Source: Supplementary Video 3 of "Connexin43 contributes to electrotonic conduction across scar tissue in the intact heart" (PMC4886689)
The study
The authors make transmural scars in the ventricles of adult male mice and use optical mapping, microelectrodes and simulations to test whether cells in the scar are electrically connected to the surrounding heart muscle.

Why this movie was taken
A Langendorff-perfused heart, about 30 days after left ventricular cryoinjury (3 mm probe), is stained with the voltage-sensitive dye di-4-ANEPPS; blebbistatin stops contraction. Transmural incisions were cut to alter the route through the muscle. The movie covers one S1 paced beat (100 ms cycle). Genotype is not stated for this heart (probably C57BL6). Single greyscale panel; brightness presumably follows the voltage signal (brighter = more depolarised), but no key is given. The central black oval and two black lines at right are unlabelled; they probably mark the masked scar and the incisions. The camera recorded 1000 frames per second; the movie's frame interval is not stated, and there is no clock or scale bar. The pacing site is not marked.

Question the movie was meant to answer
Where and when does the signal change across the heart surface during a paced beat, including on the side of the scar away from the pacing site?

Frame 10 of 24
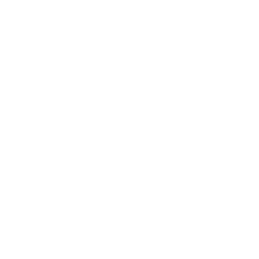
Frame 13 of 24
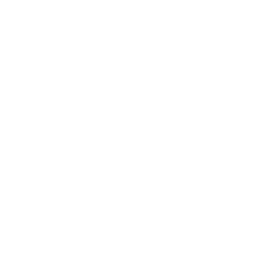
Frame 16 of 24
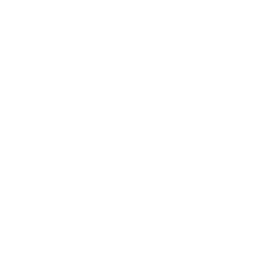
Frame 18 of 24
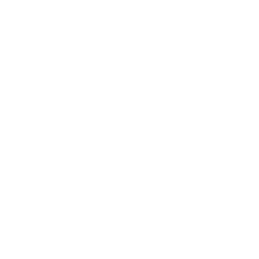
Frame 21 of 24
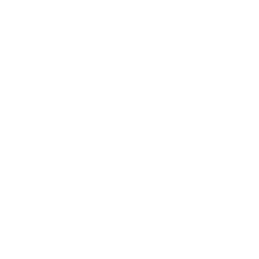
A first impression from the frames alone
A thin rim of muscle beside the scar depolarises almost at once over long stretches. Seen: a faint rise lines the far rim at frame 16 and brightens together over long stretches, while muscle slightly farther out stays dim. Inference: activation along the rim appears several times faster than the main wave. This could mean recruitment from behind the rim, a surviving fast layer (possibly Purkinje or endocardial), or passive current from the scar. Near-simultaneity is evidence separate from the bulge positions, because a normal wave bending round a hole should show a clear time gradient.

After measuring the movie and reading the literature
Far scar edge lights up almost together
In one injured mouse heart, two stretches of muscle about 1 mm long on the far edge of the scar each fire almost at once in an ordinary paced beat, which fits the authors' idea that current arrives through the scar, although the movie hides the scar itself and cannot show the crossing.

What cannot be tested comes first. The scar is masked in both movies of this heart, and there is no endocardial map, histology or control heart, so how excitation reaches the far rim is inferred, not seen. Also, the near-synchrony did not fully repeat in the second beat.

In the ordinary paced beat the first reader's observation holds in 2 of 2 strips. Along the central 1.1 mm of the upper far rim the half-upstroke times differ by 0.29 ms and the steepest upstroke by 0.11 ms; along 1.3 mm of the lower rim, by 0.25 and 0.43 ms. The rim between them conducts at 0.5-0.6 m/s and fires last, and activation leaves the strips outward at 0.6-0.7 m/s. The faint frame-16 glow overstates the effect: at the 20% level the upper strip runs at 1.3 m/s, within the upper range of speeds elsewhere.

In the premature beat of the same heart the far rim is again early, but the upper strip is synchronous only at 20% and 50% of the upstroke; at 80% it spreads over 1.6 ms, and the lower strip shows a 1.8 m/s gradient.

Scatter from the scar was modelled with up to 4 px of blur and a full-size scar signal. It reproduces the early foot but not the half or 80% leads in any of the four strip-beats. Upper-rim noise is somewhat higher than farther out, so some mixing remains likely.

A surface wave is harder to dismiss. At 1 m/s it explains most of the S1 timing, and in S2 it gives the right upper-rim arrival. It does not explain why the rim leads the muscle outside it, or why in S2 the upper strip (26.0-26.4 ms) precedes both the top of the scar (about 30 ms) and the mid rim (28.5 ms). The lower strip is weaker evidence, since it adjoins the lower front and an incision that the authors blacked out.

Recruitment from the scar side is the best reading (about 65%); passive current through non-muscle cells and hidden surviving muscle cannot be separated. A Purkinje route has no support.

This is mostly the authors' own result: their legend names early distal sites, Fig 6C-D maps them, and their strongly coupled simulation fires the far rim within 0.2 ms, against 4.0 ms when weakly coupled. What is left is a description of the sites as strips rather than points, with the late mid rim unlike the uniform model, in one heart.

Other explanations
1. Light scatter or mixed scar pixels: 12% as the main cause; likely contributor to the early foot. For: models match or exceed the 20% leads. Against: with scar signal up to 100% and blur up to 4 px, model leads at 50/80% reach at most 0.58/0.26 ms (S1 upper), 0.54/0.37 (S1 lower), 0.89/0.47 (S2 upper), 0.56/0.39 (S2 lower); observed 1.12/0.88, 0.67/0.85, 1.73/1.12, 0.87/1.07. Most scatter models also lengthen the rise beyond that seen. Real scatter was not measured directly.

2. Surface wave round the scar: 25% as sufficient for the S1 strips (more for the lower strip, which adjoins the lower front and an incision); about 8% for the S2 upper strip. For: a 1 m/s wave gives roughly the right arrival times. Against: rim-first order, and the S2 mid rim firing after the upper strip.

3. Surviving intramural or subendocardial muscle crossing the scar: 20%. For: about 10-11 ms across a 3.5 mm mask is a speed slow muscle could give (inference); rat infarct scar signals were traced to surviving muscle; the authors allow a few surviving cells. Against: scars reported as transmural, cryoinjury histology not shown.

4. Purkinje fast layer: under 5%. The delay shows no fast transit; no direct test possible.

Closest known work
Nearest: PMC4886689 (opened; source): same beat, same two sites, same proposed mechanism. Left as new: only the strip length, the rim speeds and the scatter comparison, in 1 heart.
PMC5940892 (opened at passages): mouse cryolesion optical mapping, slow (0.05 mm/ms) conduction into scar and waves crossing it after Cx43 overexpression; no far-rim synchrony in the passages read.
PMC6199960 (opened at passages): rat infarct scar signals attributed to surviving myocardium, no direct evidence of fibroblast signals; supports rival 3, not about distal-rim timing.
PMC4164003 and PMC12062413 (search openings only, not opened): photon scatter distorting upstrokes; simulated non-local fibroblast coupling.

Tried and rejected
- First hole mask leaked through the electrode lines (2499 px); rebuilt (1129 px). A check timings are superseded by a check.
- The S2 fit over the full 1.65 mm was distorted by two-step upstrokes at the top; refitted on the central 1.1 mm. The refit still shows no synchrony at 80% or maximum upstroke, so my earlier statement that the strip repeats clearly in S2 is narrowed to early timing.
- My earlier statement that the S2 beat settles the matter is withdrawn: a 1 m/s surface wave reproduces the upper-rim arrival time, though not the order.
- The scatter model was widened to 4 px blur and 100% scar signal, and extended to S2.
- Uniform-speed prediction depends strongly on the chosen speed; not used as proof.
- Supp. Videos 1, 2, 7 and 9 not opened (subthreshold current injection and further simulations).

